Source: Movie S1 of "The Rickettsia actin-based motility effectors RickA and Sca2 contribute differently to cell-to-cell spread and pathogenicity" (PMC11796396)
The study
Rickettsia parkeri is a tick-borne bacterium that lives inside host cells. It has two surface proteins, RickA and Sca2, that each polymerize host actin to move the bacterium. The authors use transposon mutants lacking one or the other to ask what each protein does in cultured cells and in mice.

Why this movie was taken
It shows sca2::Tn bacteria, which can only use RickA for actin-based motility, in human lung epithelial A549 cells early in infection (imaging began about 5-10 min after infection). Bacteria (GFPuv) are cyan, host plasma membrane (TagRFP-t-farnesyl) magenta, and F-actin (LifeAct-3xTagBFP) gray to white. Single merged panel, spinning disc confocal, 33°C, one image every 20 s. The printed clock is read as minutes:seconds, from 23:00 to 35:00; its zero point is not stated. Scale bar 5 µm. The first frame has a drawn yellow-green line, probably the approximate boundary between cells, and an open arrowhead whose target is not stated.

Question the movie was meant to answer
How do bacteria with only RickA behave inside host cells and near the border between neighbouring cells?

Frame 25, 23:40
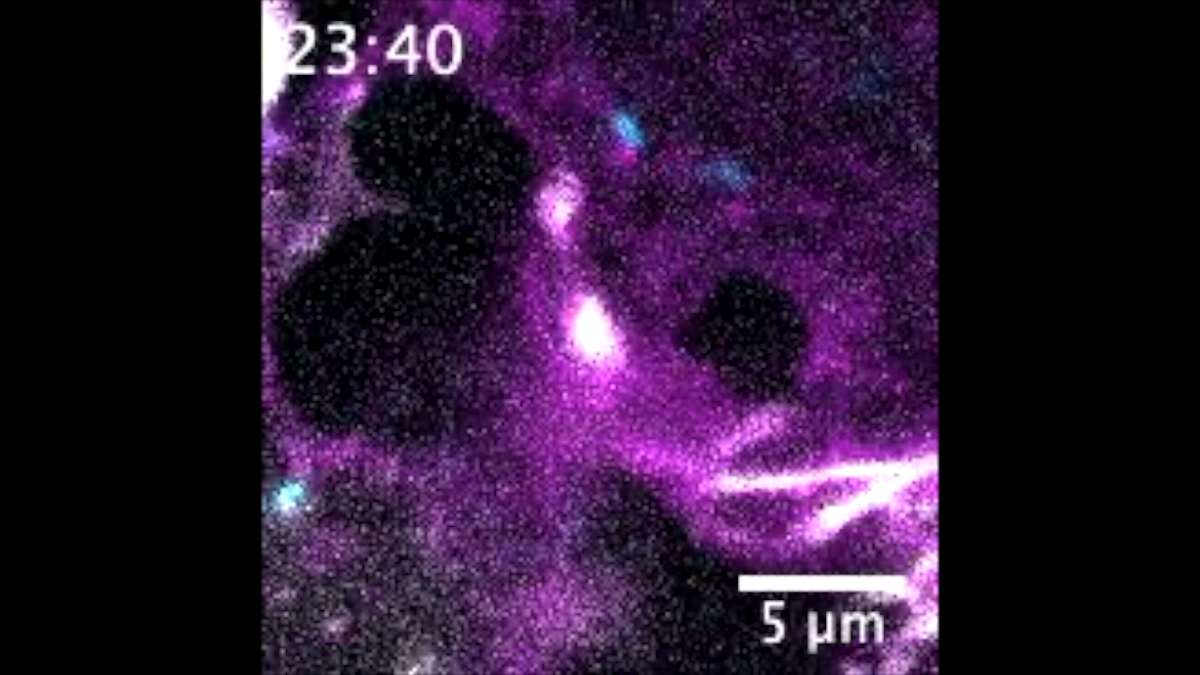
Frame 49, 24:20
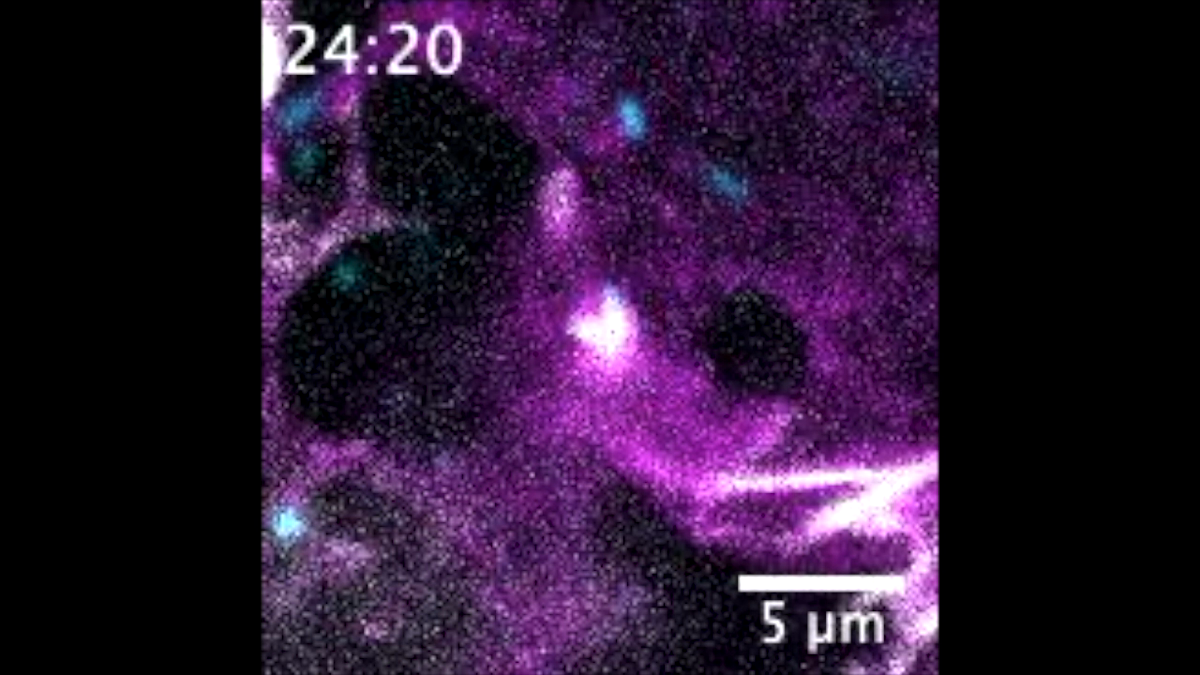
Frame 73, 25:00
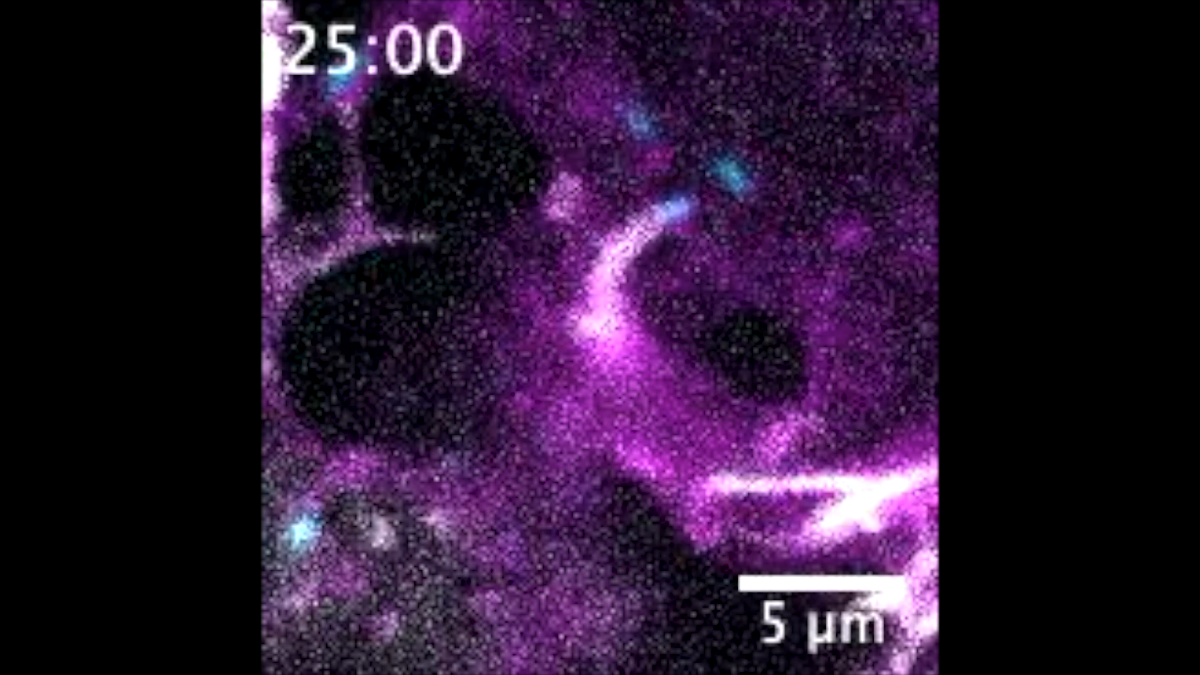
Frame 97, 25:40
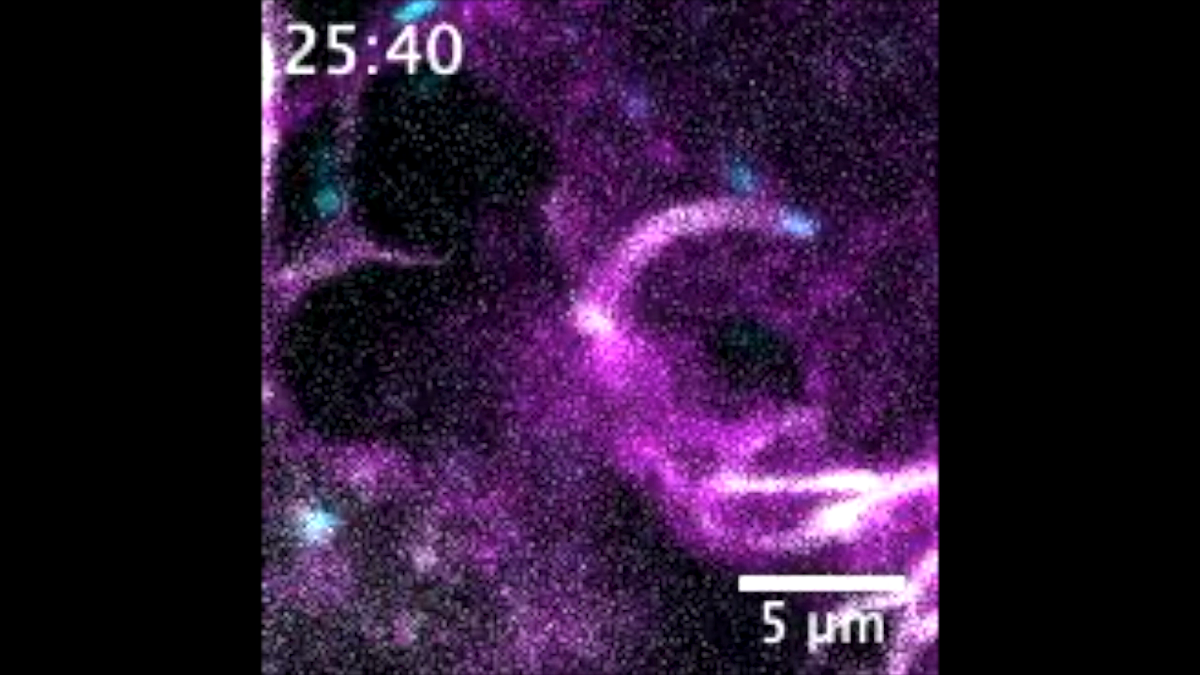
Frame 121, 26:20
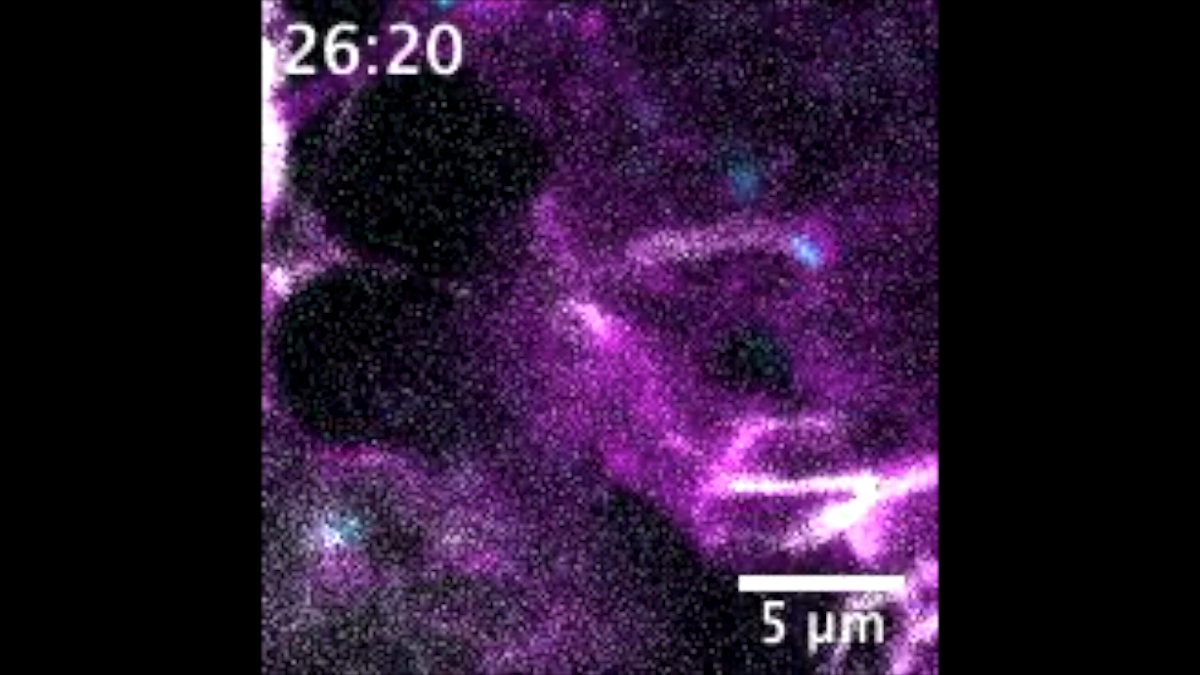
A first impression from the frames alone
A bacterium without Sca2 builds a long, membrane-rich, actin-filled probable protrusion very early in infection. Seen: a rod leaves the border patch at 24:20-24:40 and trails a curved tail, about 7 µm long by 25:40. The tail is rich in both F-actin and farnesylated membrane, and membrane signal lies around the rod's leading side at 26:20. Established: RickA tails are usually described as short and curved and as serving early motility. R. parkeri spread has been described as using short protrusions in which the bacterium has usually lost its tail, unlike the long tailed protrusions of Listeria. Inference: RickA-Arp2/3 force alone may be enough to push a long, Listeria-like tailed protrusion into a neighbour, so early spread could follow a different mechanical route from late spread. The envelope is not resolved and this is one event.

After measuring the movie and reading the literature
RickA pushes bacteria into long membrane-rich protrusions
In this one recorded event a Rickettsia bacterium that can only use its RickA protein extends an actin-filled, membrane-rich finger about 8 µm long from the cell border soon after infection, which the source paper already reports for 26 such events.

Some tests this reading needs cannot be run here. Donor and recipient membranes share one colour, a single plane is displayed, and the two mutants were imaged at different ages of infection. What follows is therefore strong for the event and weaker for its cause.

The observation holds, as one event. A rod leaves the actin-rich patch at the border and is pushed across on a curved actin tail. Rod to patch is 7.6 µm along the curve at 25:40 and peaks at 8.5 µm (7.4 straight) at 26:00, then falls to 3.7 µm by 27:20. The first reader's window missed this ending, in which the rod is pulled back and an actin ball forms there for more than four minutes.

Does the tail really carry membrane? Colour separation gives a membrane excess at five of five usable times, 25:40 to 27:00, with a membrane-to-actin ratio of 0.41-0.52. Sca2-driven tails in the cytosol in Movie S3 give 0.00-0.07, although that is a different cell and display. A membrane cap lies ahead of the rod at 26:20 and 26:40. Against this, membrane is no higher than, or barely above, its flanks at 24:40, 25:00 and 27:20, and the excess breaks up near the base at 26:20-26:40. Fig 2, with the membrane channel alone, shows a tube-like outline for this same event.

Of the two other sca2::Tn movies, S4 repeats the long protrusion, about 5-6 µm with membrane excess. S2 shows a tailed rod that fails to spread, and its membrane is mostly too clipped to judge. S3, the one rickA::Tn event, has no long tailed protrusion.

The source paper reports all of it. It describes RickA bacteria in long protrusions that keep their tails, with 12 of 26 engulfed and 14 of 26 retracted. Fig 4 and Fig S1 plot ten events per strain, and one trace resembles my track. The Discussion draws the Listeria comparison itself. Listeria work with two membrane colours (PMC12421892) shows the test still missing here.

The first reader saw correctly and inferred what the authors conclude. Nothing of substance is new. The thinning of tail actin before pull-back is a small loose end, from one event, and could be a focus change.

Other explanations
1. Cytosolic tail running under or beside a membrane fold in one cell: about 5%. For: one plane, one membrane colour, no continuous neck at 26:20-26:40. Against: excess follows the curving tail at 5 of 5 usable times, a membrane cap lies ahead of the rod at 26:20 and 26:40, and Fig 2 shows a tube-like outline.
2. Bleed-through or clipping: about 2%. For: heavy clipping before 25:40; the S3 control is a different cell with different display settings and a darker background. Against: unclipped frames 26:20 and 26:40 keep the excess; the S3 tail has almost none at similar actin brightness; one unclipped ball frame has tail-like actin (65) and membrane excess of only 4.
3. Length set by time after infection or cell state rather than by RickA: not excluded. It does not touch the observation. The authors saw no RickA-driven spread at 27 h.
4. Drift or focus: unlikely for the movement, since by eye nearby rods and the patch shift little while this rod travels several µm; focus change could explain the actin dip at the base.

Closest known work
PMC11796396 (source, opened): same event, same reading, same Listeria comparison; nothing of substance is left as new.
PMC12421892 (opened, passages): Listeria protrusions with two-colour donor and recipient membranes; same class of event, different bacterium, and has the two-colour test missing here.
PMC5964526 (opened, passages): same R. parkeri mutants; early RickA tails described as short and slow; no live protrusions in the passages read.
PMC3728924 (opened, passages): review; passages read give formin-like Rickettsia tails only.
The wild-type R. parkeri study (reference 16 of the source) was not found and is known only as quoted there: short protrusions at 1 day.

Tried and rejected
Tail membrane in early frames: unusable or negative. Actin ball as an in-movie membrane-free control: not clean. S2 tail membrane: two of three frames too clipped. Automatic rod position at 24:40: weak. Search for the vinculin/Sca4 paper: not returned.

